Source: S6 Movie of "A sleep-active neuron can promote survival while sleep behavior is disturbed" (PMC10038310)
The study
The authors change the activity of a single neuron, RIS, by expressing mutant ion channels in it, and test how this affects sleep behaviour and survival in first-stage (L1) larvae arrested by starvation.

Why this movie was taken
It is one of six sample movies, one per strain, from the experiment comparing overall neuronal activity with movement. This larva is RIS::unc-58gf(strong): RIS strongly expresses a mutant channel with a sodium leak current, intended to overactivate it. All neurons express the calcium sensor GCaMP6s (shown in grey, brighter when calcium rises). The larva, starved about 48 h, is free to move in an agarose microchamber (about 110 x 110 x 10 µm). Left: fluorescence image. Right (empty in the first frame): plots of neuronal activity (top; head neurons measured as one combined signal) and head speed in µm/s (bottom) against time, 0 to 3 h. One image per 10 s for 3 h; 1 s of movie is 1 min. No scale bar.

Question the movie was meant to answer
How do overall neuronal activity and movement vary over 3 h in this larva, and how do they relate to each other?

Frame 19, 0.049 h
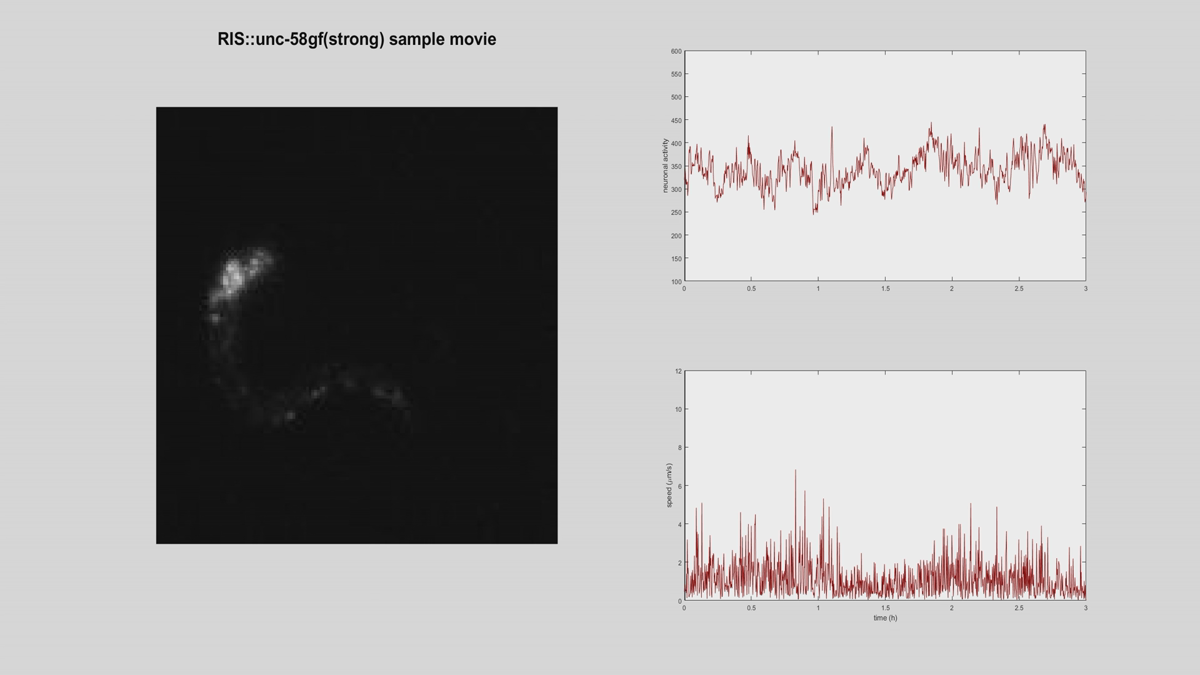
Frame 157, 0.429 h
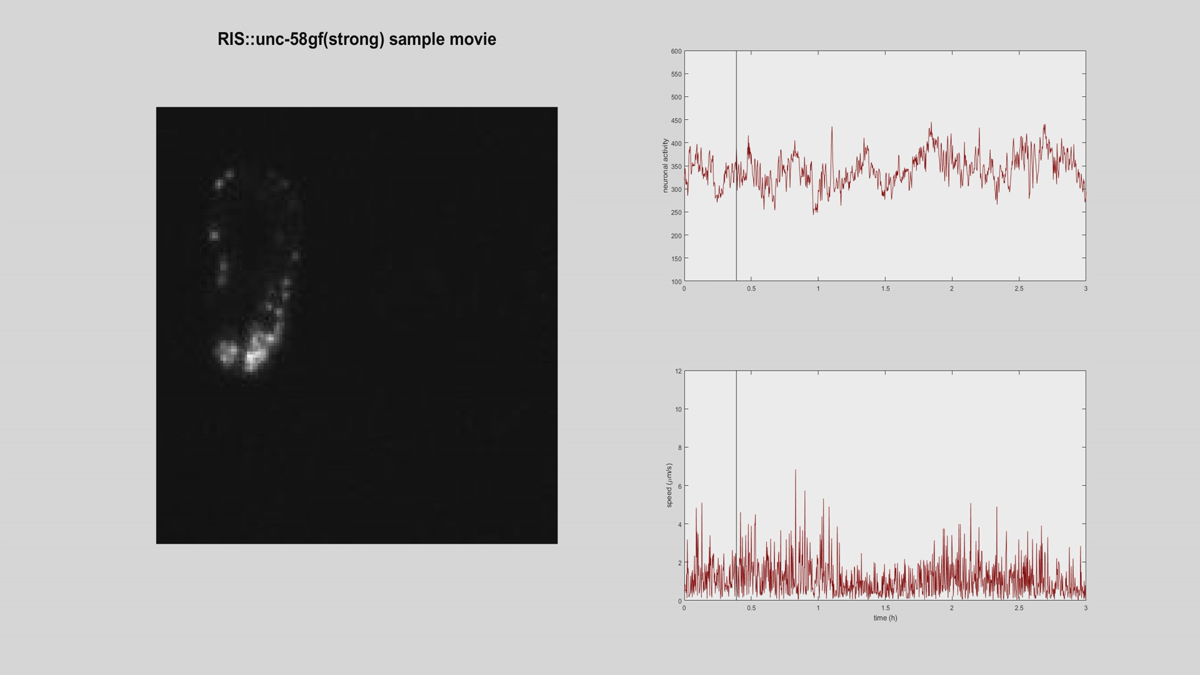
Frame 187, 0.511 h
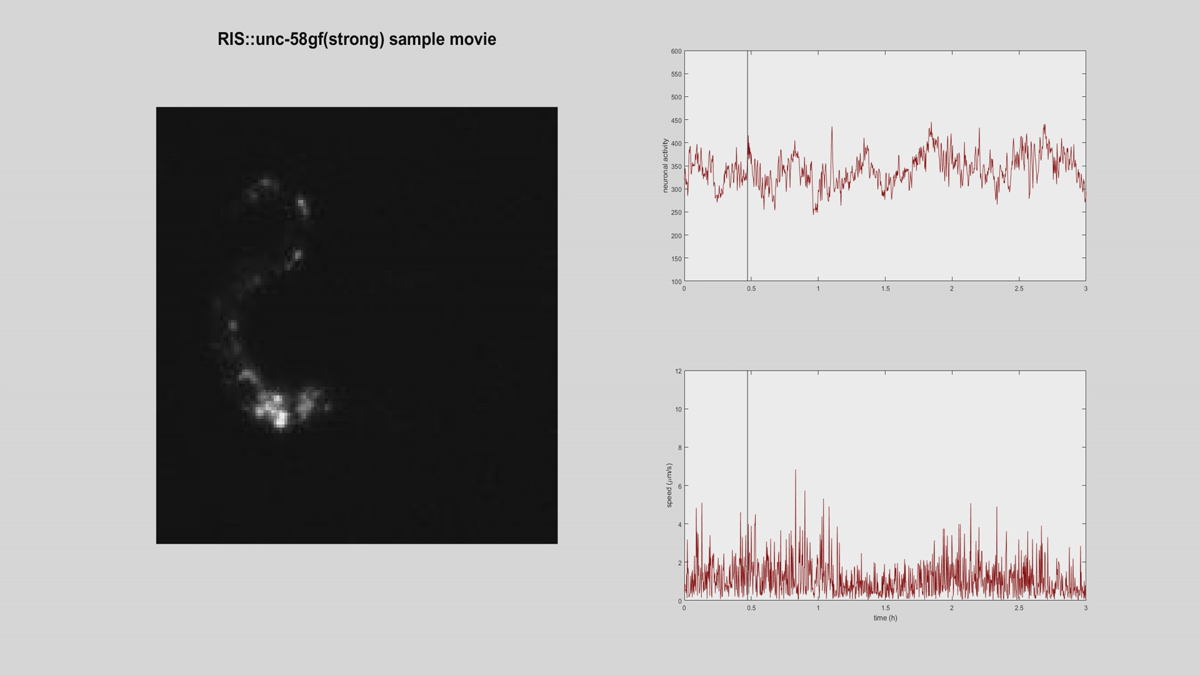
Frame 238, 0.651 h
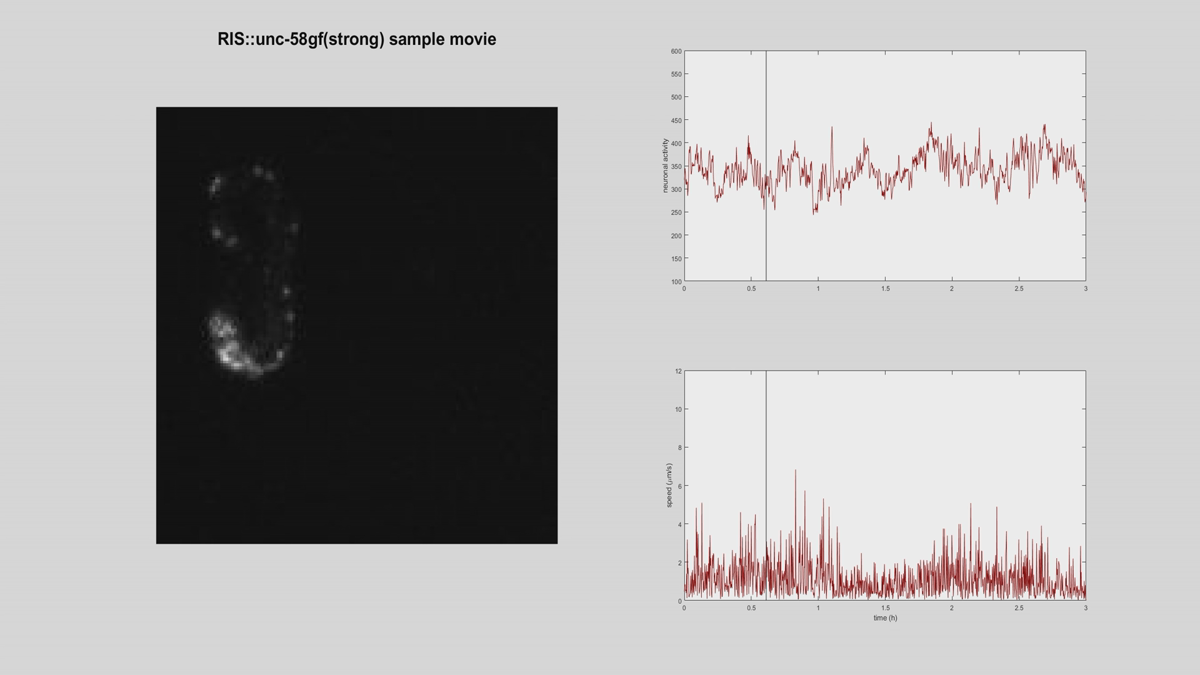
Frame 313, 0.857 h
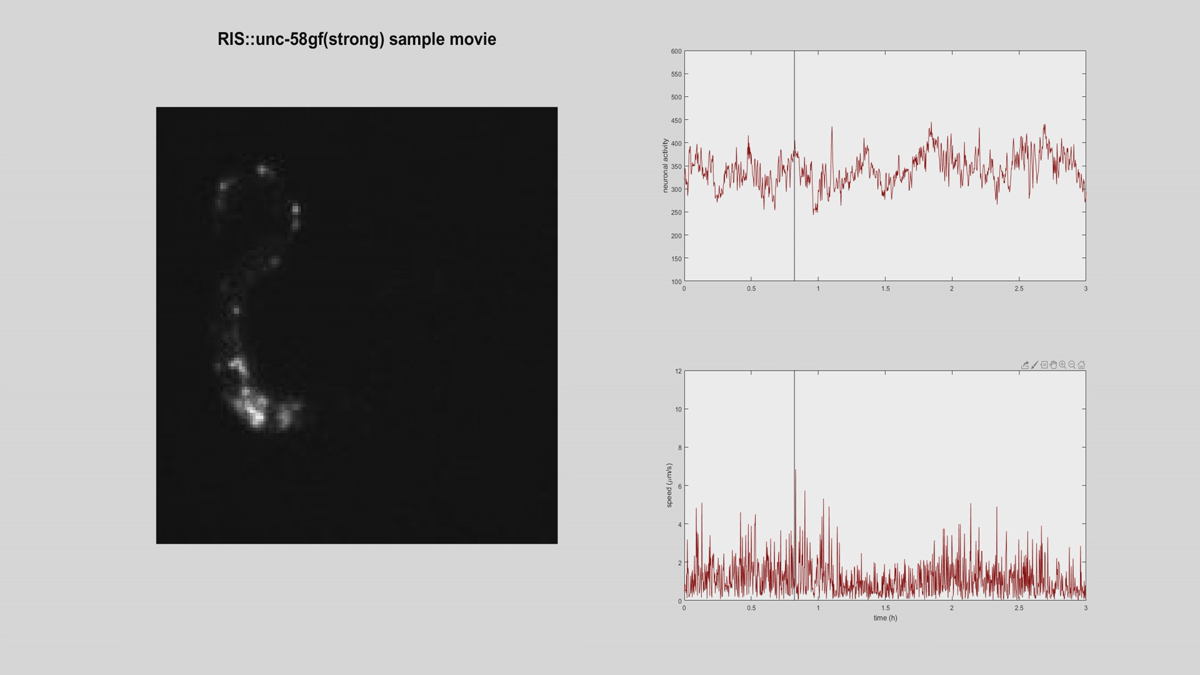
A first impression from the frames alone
Head calcium and locomotion are almost uncoupled in a larva that never clearly sleeps. Seen: the head signal stays between about 245 and 445 with no sustained collapse, and no two-minute stretch is still. Calcium and speed rise together at some times (near 0.48, 0.83 and 1.85-2.05 h by the plot cursor) but separate at others: high calcium with weak movement near 1.35 h, low calcium with a speed peak near 2.33 h. In my summary the correlation, averaged over minutes, was only about 0.1. Established: RIS normally depolarizes at sleep onset, and arrested L1 larvae normally alternate sleep and wake. Inference: tight coupling may come mainly from switching between sleep and wake, so losing sleep exposes a head activity level largely independent of crawling. A constant sodium leak may abolish timed sleep much as silencing RIS would, opposite to the intended overactivation.

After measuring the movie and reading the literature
Brain activity barely tracks movement in sleepless worms
In one starved worm larva that never clearly sleeps because one sleep neuron is altered, total head-neuron activity and head speed are nearly unrelated over three hours, whereas in one normal larva they rise and fall together, even within its waking periods.

What cannot be tested comes first. There is one larva per strain, no reference fluorophore, and no RIS or arousal signal in these movies. Causes are therefore inference.

Normal starved L1 larvae alternate sleep and wake, and their head neurons dim when they stop. In the wild-type movie activity and head speed correlate at 0.86. The larva in question, whose sleep neuron RIS carries a strong sodium leak, is different. Its head signal stays between about 243 and 445, it is never still for two minutes, and over three hours activity and speed correlate at 0.07, no better than chance shifts. Measuring the images directly gives the same answer, including for whole-body motion. The first reader's observation is real.

It needs narrowing. With slow trends removed a weak minute-scale link remains (about 0.3), mostly in the first hour, hidden by an opposing slow drift. Activity and movement are weakly coupled, not independent.

The pattern is probably not specific to this channel. The one other usable sleepless larva, with RIS silenced by twk-18gf, is also weakly coupled (0.15). All three larvae that sleep are strongly coupled over the whole run (0.64-0.86). A third sleepless movie, S3, is set aside: its plotted traces do not match the animal shown, whereas plotted activity matches at 0.89 or better in the other five.

The reader proposed that coupling comes mainly from switching between sleep and wake. The evidence is split. For it, one larva (egl-23gf weak) shows only 0.15 during 0.85 h of unbroken wake. Against it, wild-type wake bouts alone, even trimmed, still give 0.62-0.71, with a relative slope of about 0.3 against 0.13 or less here. A same-speed comparison agrees but includes sleep-wake edges. Graded arousal inside wake would fit both, but that is untested. Poor head movement in this curled strain, a narrow activity range and posture noise may all contribute.

The rest is in the source paper. It plots these traces (S5F), reports sleeplessness and raised overall activity, and shows RIS calcium flat and high without transients (Fig 4F-H). It gives no within-animal coupling in the parts I read. Its legends say inactivity and quiescence correlate, yet here the only shaded bout coincides with average movement (1.36 against 1.29 µm/s). Its detector rescales each animal to its own range, which may create such bouts. At rare true quiescence bouts activity does fall in this strain (Fig 6B).

The result is modest: a real single-animal pattern, largely expected once sleep is lost, with one open question that the authors' existing data could answer.

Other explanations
1. Head speed is a poor readout in this uncoordinated, curled strain (about 20%). For: the paper reports reduced head speed, unchanged tail speed, a more curved body and raised muscle calcium. Against: whole-body motion is no better (0.01 from images, 0.11 against the plot), and twk-18gf, with head speed not significantly changed, is also weakly coupled.
2. Range restriction (about 15%). For: activity CV only 0.08. Against: over the same absolute speeds (0.47-2.62 µm/s) the slope is 79 activity units per µm/s in wild type (r 0.68), 70 and 126 in the other sleepers, 4 here. That range includes sleep-wake edges, so it is not a clean test. Wild-type wake-only relative slope 0.33 against 0.13 in this larva's first 1.1 h and 0.02 overall. A test matched for both wake and activity range was not run.
3. Posture, focus or overlap noise in a single-colour sensor (about 15%). For: Methods list mKate2 reference only for RIS, RIM and PLM; the coiled body overlaps the head. Against: removing head position does not restore coupling (0.03), and wild type gives 0.84 after the same correction. Depth and head roll untested.
4. Direct effect of leak in IL2 or motor neurons (about 5%; weak ventral-cord expression). Would not explain twk-18gf. Not testable here.
5. Plot and image from different animals: excluded here (r 0.91-0.93), but apparent in S3 Movie.

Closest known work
Nearest: PMC10038310 (source, opened): same trace, same sleeplessness. Left as new: only the within-animal number and the wake-only comparison.
PMC6264389 (opened, passages): pan-neuronal calcium falls with sleep in arrested L1; same sensor and setting; sleep against wake only.
PMC7053779 (opened, passages): overall brain and behavioural activity 'correlated throughout the experiment' during RIS hyperpolarisation and rebound; outwardly the opposite, but acute.
PMC6834590 (opened, passages): average ganglion activity correlates with behaviour across adult sleep-wake transitions; aptf-1 loses sleep, but activity against movement in that mutant was not found in the passages read.
PMC8439659 (opened, passages): in moving adults velocity is carried by neurons of diverse tuning; fits a sum being a poor speed readout, but the sum is not tested in the passages read.
PMC13082328 (opened, passages): RIS and AIY in L1 arrest; no pan-neuronal match found.
PMC7252393 (search result only): aptf-1 mutants mainly lack head-movement quiescence.
Searches: checks. Not opened: Skora 2018 (PMC5846868), brain-wide sleep on starvation.

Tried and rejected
First digitisation picked up axis and tick ink; redone with masks, conclusions unchanged; its printed min-max values still touch tick ink and are not used. Not supported as sole causes: saturation, head position, whole-body instead of head motion, time lag (best lag 18 min, r 0.07). Range restriction is only partly tested. S3 plot against all movies' images, shifted or reversed: no match better than mismatched pairs. My head tracker could fail there; in the other five movies it matches plotted activity at r 0.89-1.00, but plotted speed only at 0.60-0.93.

